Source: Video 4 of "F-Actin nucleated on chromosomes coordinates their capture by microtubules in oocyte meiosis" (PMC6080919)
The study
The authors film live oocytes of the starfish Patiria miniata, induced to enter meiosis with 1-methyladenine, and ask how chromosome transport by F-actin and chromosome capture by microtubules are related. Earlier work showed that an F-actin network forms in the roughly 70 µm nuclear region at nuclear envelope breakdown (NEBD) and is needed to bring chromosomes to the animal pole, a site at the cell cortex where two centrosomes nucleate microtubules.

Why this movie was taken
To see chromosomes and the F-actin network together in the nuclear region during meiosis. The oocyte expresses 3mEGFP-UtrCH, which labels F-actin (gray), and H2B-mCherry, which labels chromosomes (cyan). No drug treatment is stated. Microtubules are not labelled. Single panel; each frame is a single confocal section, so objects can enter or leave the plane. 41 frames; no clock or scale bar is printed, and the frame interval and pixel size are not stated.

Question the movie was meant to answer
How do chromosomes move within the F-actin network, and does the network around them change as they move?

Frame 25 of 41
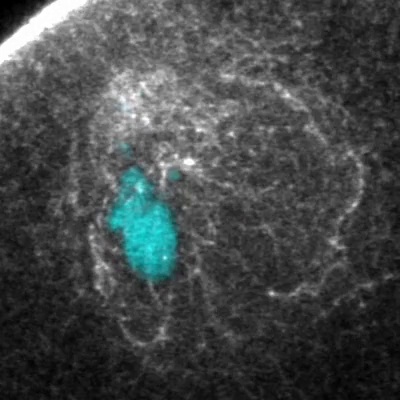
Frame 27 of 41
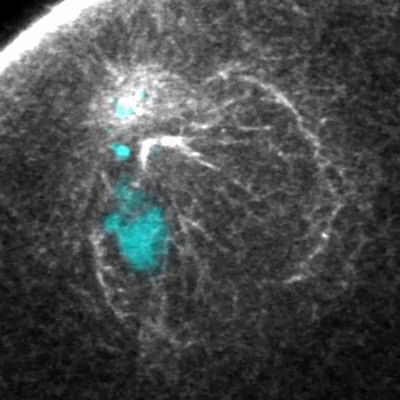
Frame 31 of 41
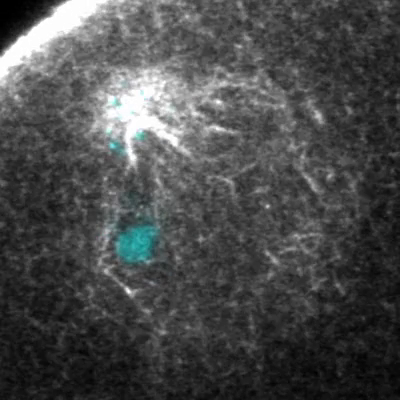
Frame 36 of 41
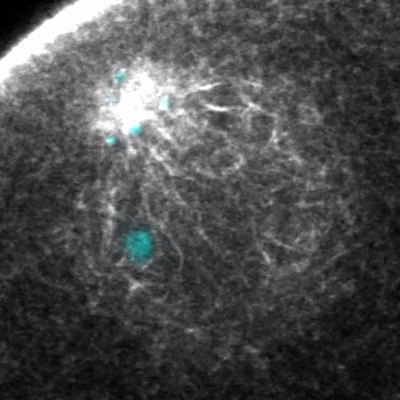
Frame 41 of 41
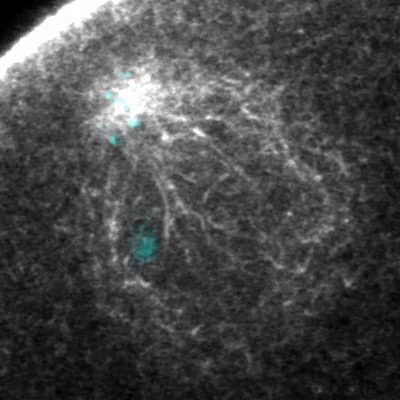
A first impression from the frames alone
Bright chromosomes with no visible actin coat sit a few micrometres from a chromosome with a massive one. Seen: in frames 26–30 a compact, strongly H2B-positive body beside the patch, and a smaller spot near it, have almost no UtrCH enrichment, while the neighbouring lone chromosome carries a saturated arch. The brighter body barely moves and stays at the patch edge to the end. Established: starfish chromosomes are reported to carry Arp2/3-assembled patches. Inference: coating may be heterogeneous, perhaps lost earlier on chromosomes already delivered or captured and kept on those still travelling, which would tie actin loss to each chromosome's own state rather than to a single oocyte-wide time.

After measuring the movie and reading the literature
Bare chromosomes beside an actin arch: dragged network
In one oocyte, a chromosome under a bright actin arch sits near bodies with no actin around them, but that chromosome was itself bare before it moved, so the arch is most likely network swept up in front of it and not a coat it had kept.

What cannot be tested comes first: this movie labels neither microtubules nor Arp2/3, is a single plane, and gives one oocyte with one arch. The cause of the arch is therefore inferred.

The contrast itself is real. A compact H2B-positive body near the pole has an actin shell of 0.76-0.90 of its surroundings in frames 26-28, at the 14th-18th percentile of equally distant positions. A chromosome 4-7 µm away lies under an arch that saturates up to 19% of its disc by frame 30. A smaller spot is also bare.

The first reader took the arch for a coat that this chromosome had kept and the others had lost. The movie holds its own test. The arch chromosome is the isolated one seen at the start, where it rests for 19 frames with no coat (0.81-0.96 in the 18 frames where it is detected). It sets off at frame 20, is out of view in frames 22-24, and returns where constant speed predicts. Only then does actin gather, and mainly ahead of it. Because the pole is bright anyway, I compared the lead/trail ratio with 22-32 positions equally far away: 1.76-2.26 in frames 25-30, above every control in 6 of 6 frames, and about 1 in frames 19-21. A coat kept from earlier would have been present before the journey. One result is less tidy: the bare body also exceeds its controls in 2 of 5 frames, more weakly (1.52, 1.71), so a one-sided gradient alone is not proof.

The authors read this event the same way. Fig. 3C follows this chromosome, and the text says captured chromosomes go through the network 'dragging F-actin bundles along'. New assembly ahead of the chromosome remains possible (about 10%).

The wider idea, that coats differ and their loss relates to capture, is already measured in Figs. 4, 5 and S3. In Video 5, 9 of 10 tracked objects lose half their ArpC1 shell at 5.0-6.9 min despite peaks from 43 to 190, and one does not. This favours largely shared timing. But Fig. S3B shows about four control chromosomes captured with actin still high, so it is not absolute; there, actin also rises again on arrival, opposite to shedding on delivery. These are other oocytes, and this one captures late (16-17 min against mostly 8-11).

What remains is small: the bare body enters during a plane shift, may be two chromosomes or a nucleolar fragment, and its history is unseen. Observation sound for one oocyte; interpretation not supported.

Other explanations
(a) Coat kept while travelling, shed on delivery or capture (first reader): about 5%. Against: bare at rest and actin gained during travel, 1 of 1; bodies inside the collecting patch have shell ratios 1.16-1.37; in Fig. S3B UtrCH around control chromosomes rises again on arrival. For: two bare bodies lie near the pole, and patches do fall before most captures (Fig. 5).
(b) New actin assembled on or ahead of the chromosome during transport: about 10%. Fits the one-sided signal too; not excluded without Arp2/3 label or turnover data.
The following concern the bare body and can coexist:
(c) It is a nucleolar fragment: about 15%. For: brightness like the nucleolus, lies above shedding lobes, shrinks. Against: compact, ends at about 1.6 µm (the model's chromosome size), stays about 15 frames at the pole.
(d) Its own swept actin is out of plane or was shed before it was seen: about 25%. It enters at frames 25-26 during the shift.
(e) Overlay bias: cyan vanishes where gray saturates, so visible bodies are biased toward bare. This does not create the contrast: bright-body rings 6-12 px out, beyond colour bleeding, are also low in frames 26-28 (90-118 of 255).

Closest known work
PMC6080919 (source, opened): nearest. Same movie; arch attributed to dragged network; patch variation and coordinated loss measured per chromosome. Left as new: only the uncommented bare body beside the arch, and my lead/trail numbers. PMC5788506 (Bun et al. 2018, opened by keyword): starfish network contraction; the passages returned do not treat chromosome coats or chromosomes dragging network. Abstract openings only, not opened: PMC10014578 (actin-driven clustering in pig/human oocytes), PMC7028370 (starfish nuclear-envelope actin shell). Lénárt et al. 2005 was not read.

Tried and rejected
Automatic tracking of the arch chromosome failed (lost in frames 22-24; at the high threshold from 26), so frames 25-41 were hand-seeded and re-centred. The tracker merged the small spot with the bright body after frame 31; those rows were discarded. An initial lead/trail comparison had no control; a check adds one. Its frame-24 arch row uses an interpolated position (chromosome unseen; 1.39, 74th percentile) and is not used; a check's frame-24 row was centred on a fading droplet and is dropped. Same-distance controls lose power after frame 28. Undefined control means in a check are not used.

V5 control for the shell measure (2D projection, so overlaps remain): 10 tracks of at least 20 frames. 9 of 10 fall from peak to half at 5.0-6.9 min although peaks range 43-190; 1 of 10 shows no fall, its maximum 43 coming at the end. The earlier wording 'gone chromosome by chromosome within about 2 min' is withdrawn. No repeated frames were found.

